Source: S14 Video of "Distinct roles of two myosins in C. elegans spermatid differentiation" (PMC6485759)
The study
The authors dissect sperm-forming cells from male worms, culture them in an optimised medium and film them live. They test what two actin-based motors, non-muscle myosin II (heavy chain NMY-2) and myosin VI (SPE-15), do as spermatocytes divide and differentiate. In this process, haploid spermatids shed unneeded cell contents into a residual body, a discarded portion of cytoplasm.

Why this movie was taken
To compare both motors in the same cells. Two connected secondary spermatocytes come from a him-5 male (the control strain, used because it yields many males), with no drug treatment. Both proteins are endogenously tagged. Top left, NMY-2::mCherry (red); top right, GFP::SPE-15 (green); bottom left, transmitted-light (DIC-type) view; bottom right, merge of all three. Spinning-disk confocal, focused on the middle section of the cells; one frame every 20 s for about 62 min, with the clock printed as h:min:s. Scale bar 5 µm.

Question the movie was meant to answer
Where is each of the two myosins over time during meiosis and differentiation, and how do their distributions compare?

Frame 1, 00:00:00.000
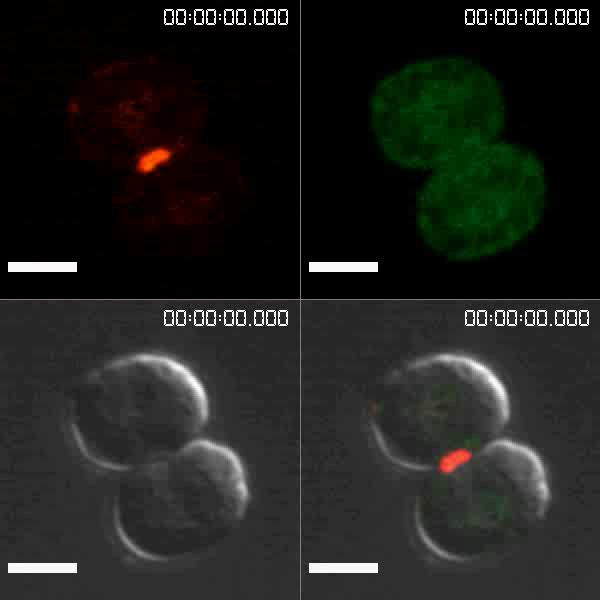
These are two sister secondary spermatocytes, cells about 9-10 µm across that stayed connected after meiosis I. From other work, each normally goes through meiosis II and yields haploid spermatids, which bud away from a central residual body. Spermatids keep the chromatin, mitochondria and the organelles carrying major sperm protein, while the residual body takes actin, tubulin, ribosomes and most of the endomembranes.

The two motors could contribute differently. NMY-2 assembles into bipolar filaments that slide actin and contract the cortex, as in a cytokinetic ring. Myosin VI (SPE-15) walks toward actin minus ends (confirmed for the worm protein, PMC11040104), so it could carry or anchor cargo, or organise actin, while contents are sorted. Tagging both in the same cells tests whether they share sites and timing.

At present the pair appears to be between divisions, since neither cell has a meiosis II furrow. NMY-2 is concentrated in a compact bar about 2.5 µm long at the junction between the sisters, probably left from the meiosis I furrow and still holding the bridge; elsewhere it is faint, with one small spot on the upper cell's cortex. SPE-15 fills both cytoplasms without clear enrichment at the cortex or at the junction. The motors therefore start out distributed differently.

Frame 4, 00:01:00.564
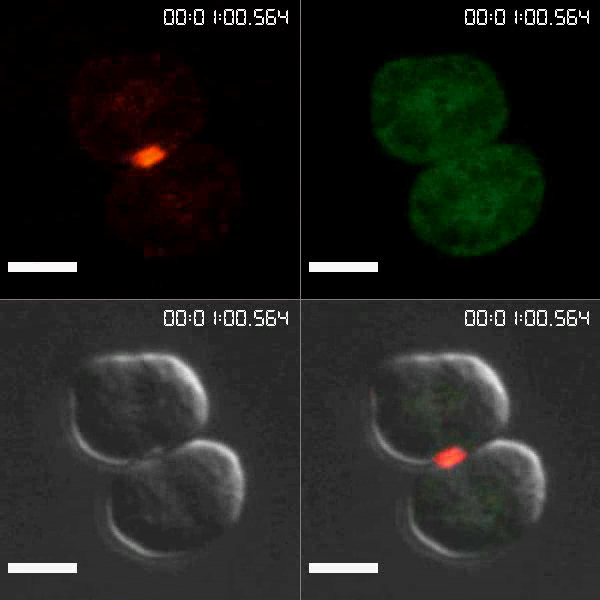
The upper sister is beginning to change shape. Its rounded free side, opposite the junction, flattens progressively over the minute, by about half a micrometre, leaving it squarer with a hint of a shallow dip. This could be cortical remodelling or cell elongation as meiosis II approaches, but there is still no clear furrow. NMY-2 has not gathered along the flattened side in this section, so local myosin II contraction is not evident there. A change in internal pressure, spindle-driven elongation or a small roll of the cell could also reshape it.

The NMY-2 bar stays at the junction with little change in length and tilts slightly as the lower sister shifts, which supports a stable remnant of the first division that still marks the link between the cells. The small NMY-2 spot on the upper cortex fades, so it was transient or moved out of focus. SPE-15 remains spread through both cytoplasms, still without clear enrichment at the cortex or at the NMY-2 bar.

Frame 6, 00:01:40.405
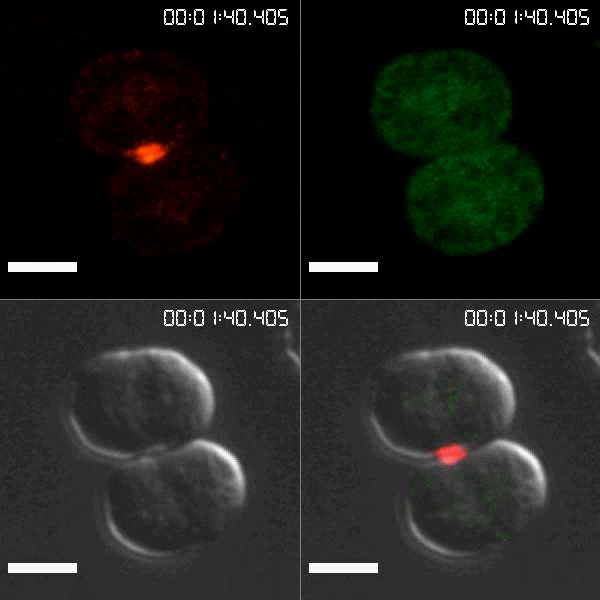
The upper sister's flattening partly reverses: over these 40 seconds its free side bulges outward again by a fraction of a micrometre, the shallow dip disappears and the cell becomes a smooth, slightly broader oval. This weakens my earlier suggestion that the dip might be an early step toward meiosis II. As the change is so small, a slight roll of the cell or a brief change in cortical tension fits better. Neither sister has a furrow, and NMY-2 shows no sustained cortical enrichment away from the junction, so there is no sign yet of a new contractile ring.

NMY-2 remains concentrated at the junction, where its bar now lies flatter along the contact between the sisters, with faint tapered ends. Its persistence while the cell's shape changes fits a stable assembly at the bridge. SPE-15 still fills both cytoplasms, with small dark patches that are probably organelles excluding it, and it does not gather with NMY-2; its blank at 1:20 is a single-frame acquisition dropout, not loss of protein.

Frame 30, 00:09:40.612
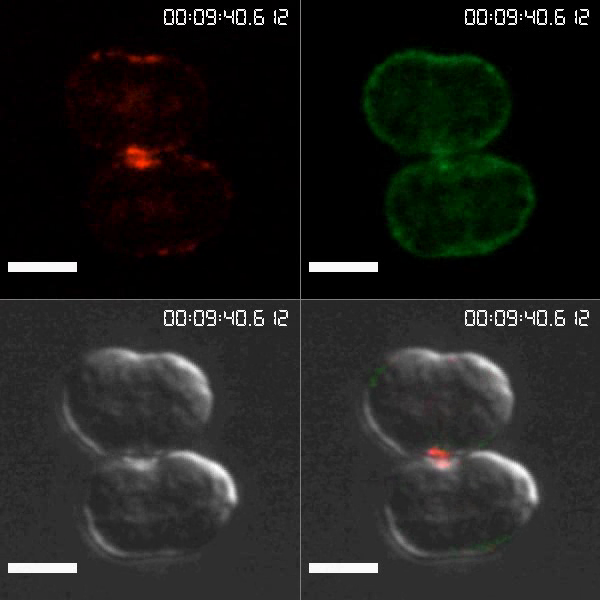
Both sisters now appear to be entering meiosis II cytokinesis, with the two motors recruited to the cortex in different patterns. SPE-15 moves first and gradually. From about 3:20 its interior signal dims, by 5:20 the cell edge matches the interior, and by 6:40-8:20 it forms a distinct rim around most of each cell, reaching about 1.6 times the interior by 9:40. The rim brightens as the interior falls, which fits redistribution onto cortical actin rather than bleaching alone.

NMY-2 follows, as faint cortical spots around 8:00 and then, by 9:40, as patches mainly on each sister's free side, opposite the junction. In the upper sister these border a shallow central dip. The lower sister has widened and flattened but is not clearly furrowed. This is probably early contractile-ring assembly, although the dip could still relax, as a notch on the upper sister at about 4:00-5:20 did.

The junctional NMY-2 splits into two lobes from about 4:20, perhaps one on each side of the bridge. SPE-15 has a weak focus there too from about 7:00, so the two motors' earlier separation at the junction is no longer complete.

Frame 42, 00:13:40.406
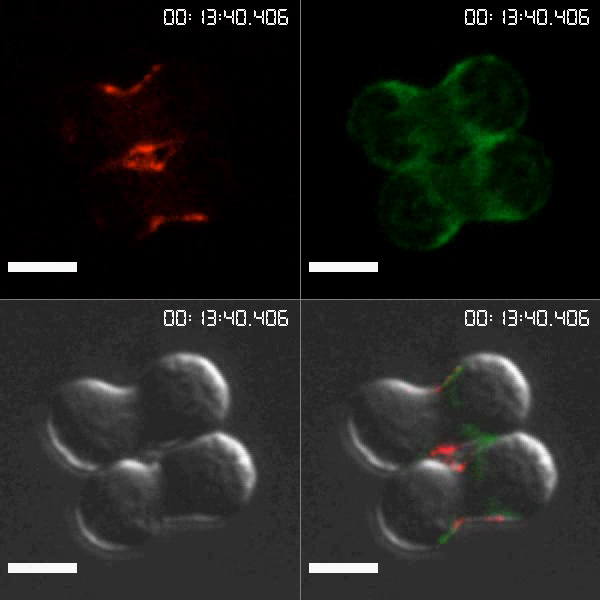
Both sisters are now in meiosis II cytokinesis, so the upper cell's dip at 9:40 was the start of a true furrow. Ingression is fastest from about 10:20 to 12:20 and yields four rounded lobes, the prospective spermatids. NMY-2 coalesces from patches into continuous bands lining each free-side furrow, as expected of an actomyosin ring seen in section. The furrows have not cut through: a neck several micrometres wide remains in each cell, and by 13:40 the upper furrow has broadened from a sharp V. This could be stalled or relaxing constriction, with the shared cytoplasm becoming a residual body.

SPE-15 sorts differently. Its even rim gives way after about 11:40 to enrichment at the lobes' inward sides and in the cytoplasm between them, while the outer poles dim. It meets NMY-2 at the furrow flanks but is mostly beside it. At the junction, NMY-2 opens into two strands around a gap, with SPE-15 strongest next to them, so the weak shared focus has not developed into lasting overlap.

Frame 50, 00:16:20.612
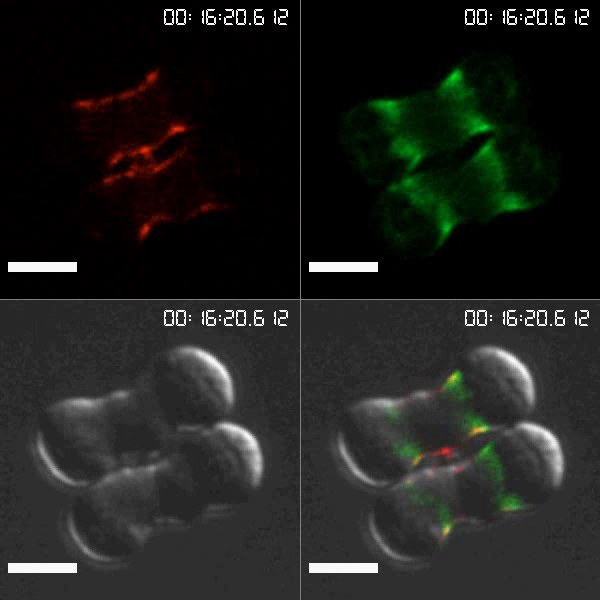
Both sisters are now converting an unfinished central cleavage into budding division. The furrows flatten, mostly after 14:40, and the neck in each becomes a broad block of shared cytoplasm, probably the forming residual body, with a prospective spermatid on either side. Constriction is therefore reversing rather than merely stalled, by relaxation of the ring, active outward spread of the cortex, or both.

NMY-2 spreads with that block's surface: the upper sister's free-side band lengthens from about 4 to 6 µm and flattens, while the lower one thins centrally and is stronger toward its ends. NMY-2 therefore lines the residual-body cortex and brightens at its corners, without spanning the spermatid boundaries. Between the sisters, its two strands part around slits lacking SPE-15, so they are probably the facing cortices, still linked near the middle.

SPE-15 leaves the spermatids' outer rims and gathers in inward-facing bands at each spermatid–residual-body boundary, clearest by 16:00. It could organise actin there or help sort contents. The motors now overlap at several boundary corners, so my "mostly beside" description no longer holds there.

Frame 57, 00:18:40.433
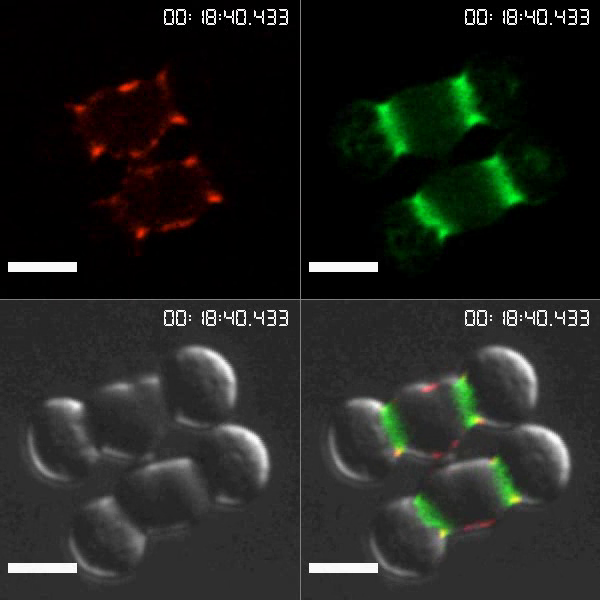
Both sisters have gone from broad sharing to clear budding, with four rounding spermatids flanking two barrel-shaped residual bodies. The necks narrow from roughly 4.5-5.5 to 3.5 µm, so the boundaries are constricting, but all four spermatids still appear attached.

SPE-15's corner-weighted bands fill in gradually at all four boundaries and become continuous bars: the middle of each rises from about a third of the corner intensity at 16:20 to about two thirds or more by 18:40. As the bars span the whole neck in this section, SPE-15 probably forms a plate. In the companion him-5 cells it also covers the boundary as a filled disc in 3D, yet detergent leaves only a ring, so a more stable rim may be built into the plate. It may act on actin that holds sorted contents apart or prepares membrane for separation.

NMY-2 condenses into foci at most bar ends, with patches and fainter signal along the residual-body cortex. The foci could be sectioned rings squeezing the necks. The motors thus overlap at the rim, with SPE-15 mostly alone across the interior. Between the sisters, the slits widen and their NMY-2 link shrinks to a small central contact.

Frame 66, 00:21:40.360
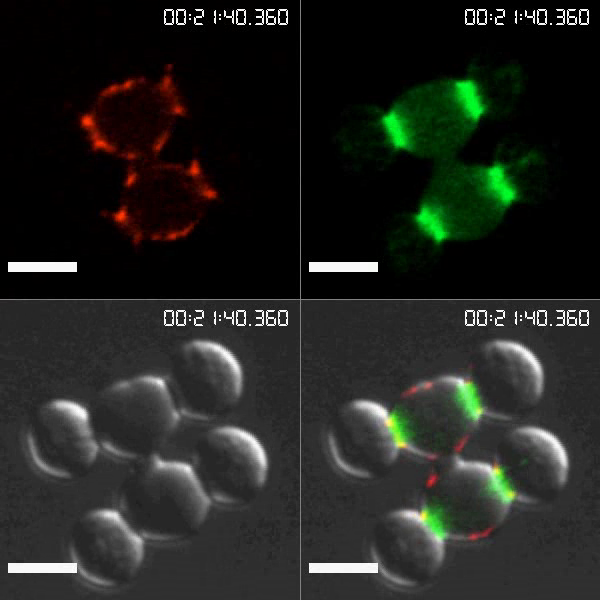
The four spermatids are being pinched further from residual bodies that are now rounding up. All four necks narrow steadily from about 3.5 to 2.5-3 µm, while the barrel-shaped residual bodies bulge between them, but every spermatid still appears attached. NMY-2 stays at the neck edges and spreads into more continuous arcs around the residual-body cortex, so cortical tension probably helps round this compartment and may help constrict the necks. At the upper left neck, its two foci join by 21:20 into a bar along the boundary, so there the motors overlap across the neck as well as at its rim.

SPE-15 shortens with the necks but also becomes polarised. Its bars keep a sharper edge facing the spermatids and blur into the residual body, whose cytoplasmic signal rises as the spermatids dim. This suggests that SPE-15 is being partitioned to the discarded side, perhaps with actin.

Between the sisters, NMY-2 now flanks a gap, and SPE-15 signal spans it from about 20:40, across roughly 1-1.5 µm. The shrinking link I described is therefore probably a persistent open bridge joining the two residual bodies, though a focus shift could have revealed it.

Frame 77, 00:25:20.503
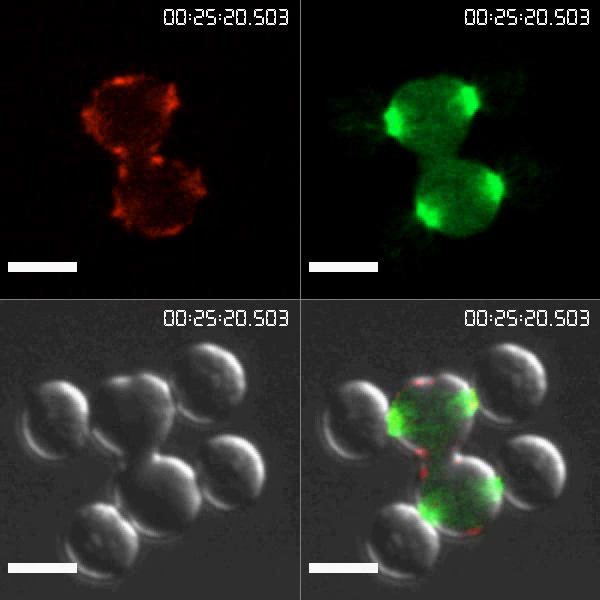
The spermatids are approaching separation as the residual bodies take in more of both motors. The necks close from about 2.5 to 2 µm, and the spermatids round off where they had been flattened against the boundary. Narrow contacts remain, so this section does not prove that any has been cut free.

SPE-15's bars shorten into caps that lose their sharp inner edge, mostly after 23:20, and grade into a brighter residual-body cytoplasm. It is probably leaving the boundary toward the discarded side, which supports the partitioning I proposed. Only faint streaks fan from the caps over the spermatids, perhaps residual actin-associated SPE-15 or thin membrane links. NMY-2's paired neck foci draw together into broader, dimmer patches, consistent with small sectioned rings that are now disassembling, while some stays on the residual-body cortex.

The bridge between the residual bodies widens from about 1.5 to 2.5 µm and fills with SPE-15, from half to about four fifths of the level in the bodies, with NMY-2 only along its sides. This supports continuous cytoplasm, and suggests the two residual bodies are beginning to merge.

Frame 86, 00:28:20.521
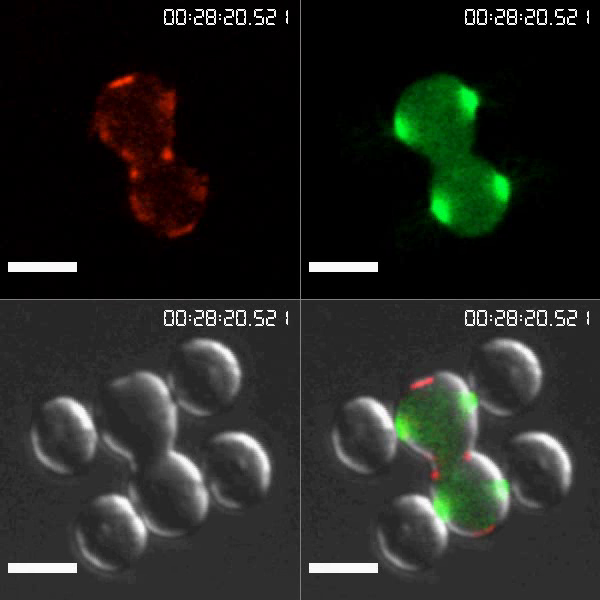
The spermatids are probably at or near separation, as the residual bodies draw in the last of their necks. The protruding SPE-15 caps shrink until they lie nearly flush with the residual-body outline, although the upper right one still ends in a small point. The streaks over the spermatids weaken, while SPE-15 remains throughout the residual-body cytoplasm, supporting its retention on the discarded side. The spermatids are rounder but still sit against the caps, and the upper left one shifts along with its cap, so thin tethers or simple adhesion may persist.

NMY-2 fades at the former necks, most clearly on the upper left, while SPE-15 stays concentrated there. This separates the two motors again and supports disassembly of the constricting rings. NMY-2 instead sharpens into short bars on the residual bodies' free sides, perhaps as cortical filaments bundle. It also persists as foci flanking the bridge, which still creeps wider, from about 2.5 to 3 µm. Merging therefore continues slowly with NMY-2 in place at the bridge, so these foci do not fully prevent widening.

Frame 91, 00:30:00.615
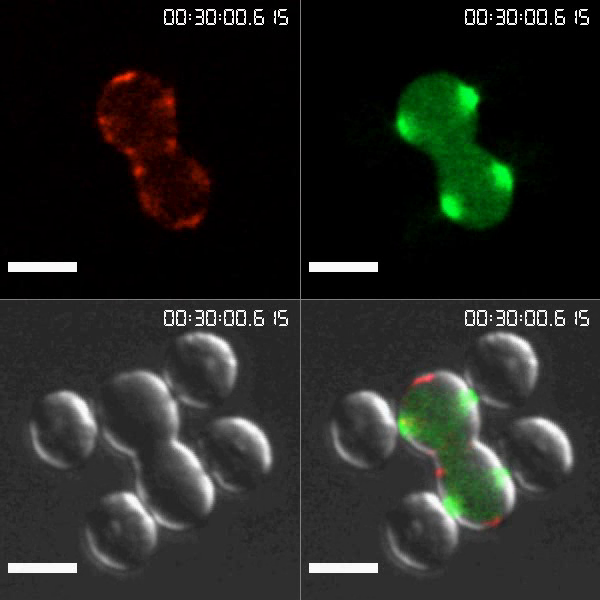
The residual bodies stay joined, and the two motors remain sorted as before, with only modest changes. At the bridge, NMY-2 becomes lopsided: its focus on the side facing the lower right spermatid dims from about 29:20, while those on the opposite side persist. The bridge still carries SPE-15 and stays about 3 µm wide. The dimming focus is still visible at 30:00, well above the cytoplasm, so this stretch does not yet show what its loss does to the bridge. Local filament disassembly is likely, though the focus may be leaving the optical section.

The lower residual body turns slightly, and its two spermatids move with its SPE-15 caps, by up to about 1 µm for the lower right one. This supports remaining tethers or adhesion, although common drift could contribute, so release is still unproven. The caps persist, with only faint streaks beyond them, indicating a lingering SPE-15 pool, perhaps on actin at the former necks. NMY-2 keeps its free-side patches and scattered cortical foci. Some still touches the upper left cap, so its fading there, noted earlier, is incomplete.

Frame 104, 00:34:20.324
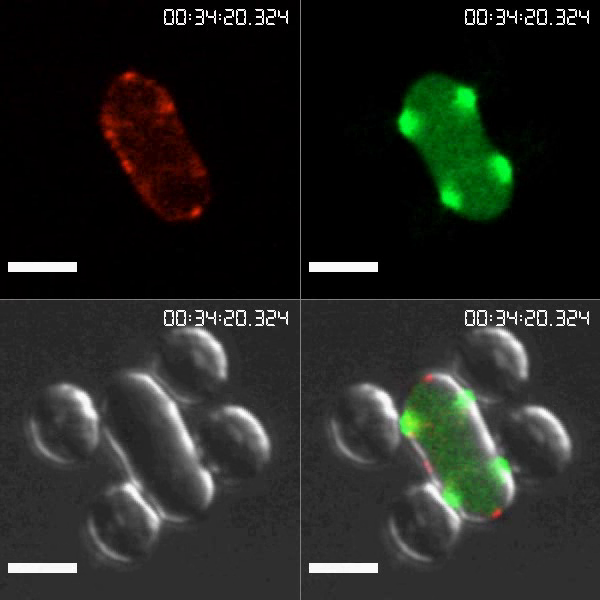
The two residual bodies are now merging into one: their bridge opens steadily from about 3 to 4.5 µm, and the dumbbell becomes a capsule with only a shallow waist. The slow widening seen before has therefore sped up. The dimming NMY-2 focus on the side facing the lower right spermatid disappears by about 30:40, just as the faster opening begins. On the opposite side NMY-2 persists, spreads into a string along the flattening flank, then dims somewhat by 34:20. Weakened constriction probably lets cortical and membrane tension smooth the shared compartment, although the timing alone does not prove that losing the focus released it.

NMY-2's free-side bars shrink to small foci, while weaker signal remains around the cortex. SPE-15 fills the merged cytoplasm, yet its four caps stay compact and separate beside the spermatids, so they are probably anchored rather than freely mixing. NMY-2 still overlaps the upper left cap. The spermatids remain against the residual body, and release is still unproven.

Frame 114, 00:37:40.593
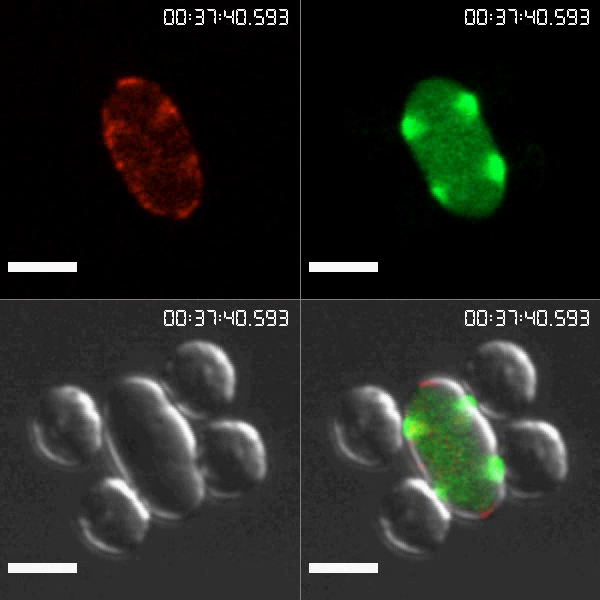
The merged residual body is relaxing into a single compact oval, as expected if cortical and membrane tension now act on one continuous compartment. Its waist broadens gradually from about 4.5 to 5.3 µm while its long axis shortens from about 11.3 to 10.5 µm, and the flank where NMY-2 had lined the old bridge now bows outward. That NMY-2 string thins to a few weak dots, which supports loss of local constriction. At the two free ends NMY-2 spreads from foci back into short arcs, so their earlier shrinkage was not simple disassembly; it also remains in diffuse patches near the caps.

SPE-15's four caps stay distinct, still resisting mixing, but the lower left one shrinks and dims, perhaps as its anchor is lost or as it leaves focus. The lower left spermatid moves out with its cap, whereas the two right-hand spermatids shift about 1 µm, more than their caps do. Their contacts are therefore probably flexible tethers or adhesion rather than stiff necks, though release remains unproven.

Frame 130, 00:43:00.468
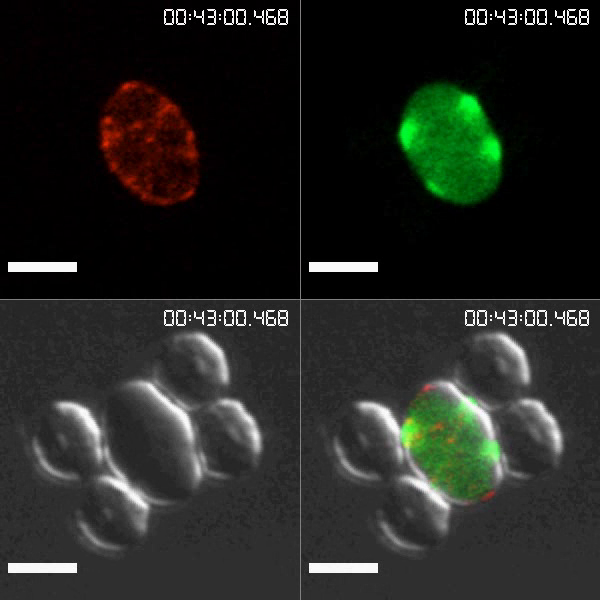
The merged residual body keeps rounding toward a broad ovoid: its long axis shortens from about 10.5 to 9 µm, its middle widens from about 5.3 to 6.2 µm, and the last trace of the waist disappears. This steady change fits surface tension and cortical tension smoothing one fluid compartment, with no local constriction needed. The shortening also brings neighbouring spermatids against each other on both flanks.

SPE-15's four caps stay at the surface but draw together in pairs. The two on the right flank close from about 5 to 3.5 µm as the old bridge surface between them shortens. They also become broader and less compact, and the lower left one flattens to a thin strip, so their anchoring is probably loosening slowly. The lower right spermatid moves with its cap, whereas the upper right shifts almost 1 µm with little cap movement; contacts remain flexible and release unproven.

NMY-2 stays in patchy arcs at both free ends and overlaps SPE-15 at the upper left cap. Interior spots stand out at 43:00, perhaps small clusters or cortex grazing the section, but similar spots flickered earlier.

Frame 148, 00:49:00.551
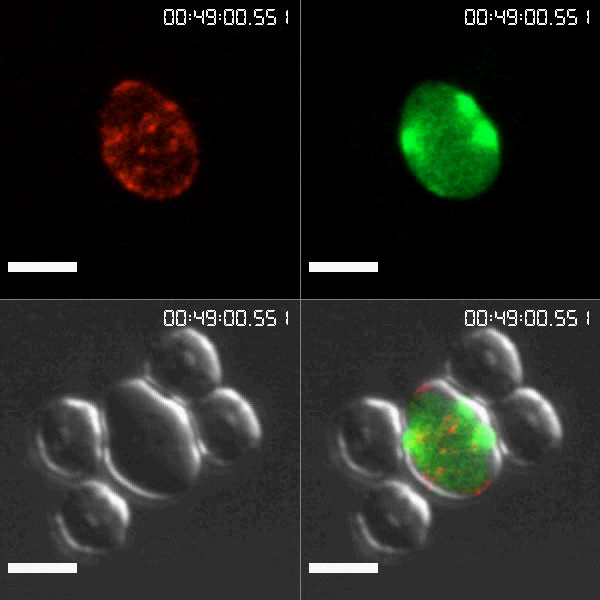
The first spermatid appears to come free. The lower left one rocks out by a fraction of a micrometre at about 45:20-45:40 and returns, then from about 46:20 moves off by roughly 1.5 µm, mostly by 47:40, leaving a gap. The return suggests that a flexible contact still held it shortly before release. Its SPE-15 strip had already faded almost to the cytoplasmic level by about 44:40, before it left, so loss of this pool preceded detachment, though the movie cannot say whether it allowed it. A fine tether outside this section remains possible, and the other three spermatids still sit against the body.

The residual body shortens only slightly more, to about 8.6 µm. Its two right-flank SPE-15 caps close from about 3.5 to 2.7 µm and broaden inward until they nearly meet. The lower right cap and spermatid shift together, so that contact still holds. The upper left cap also spreads inward, suggesting looser anchoring.

NMY-2 becomes patchier at the rim, while its interior spots recur throughout. Individual spots flicker, but as a group they now look like a lasting population, probably clusters released from the cortex or cortex grazing the section.

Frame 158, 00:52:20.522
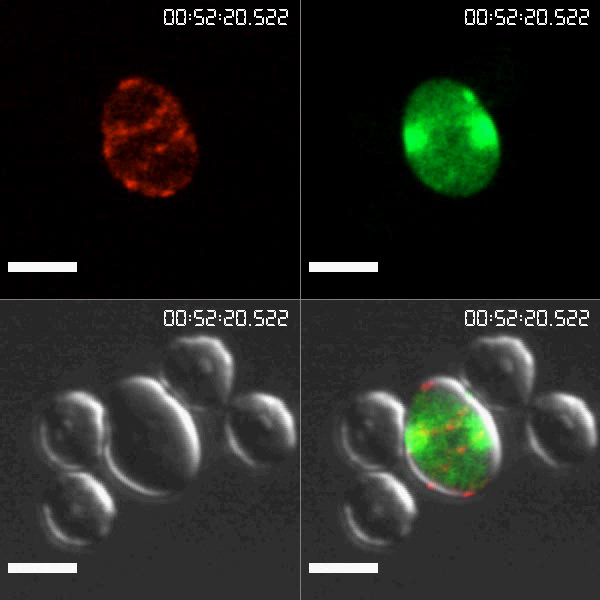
A second spermatid comes away: the lower right one holds its place until 51:20, then moves outward by about 2 µm within a minute. This sudden release suggests that a last contact gave way. A fine line between the parting cells at 51:40, and the upper right spermatid drawn to a point toward its neighbour, suggest a thin membrane tether persists. The lower left spermatid drifts farther away, supporting its earlier release; the two upper ones still touch the body.

The bright SPE-15 pool beside the departing spermatid stays on the residual body and broadens inward, while the upper right cap shrinks to a small spot though its spermatid remains close. Losing the cap is therefore not required for detachment, weakening the link I drew earlier. The two right-hand pools have probably partly merged.

NMY-2's interior spots align into oblique strings between the caps, clearest from 50:40, probably actomyosin bundles or cortex in the section. They mostly avoid SPE-15 except near the left cap.

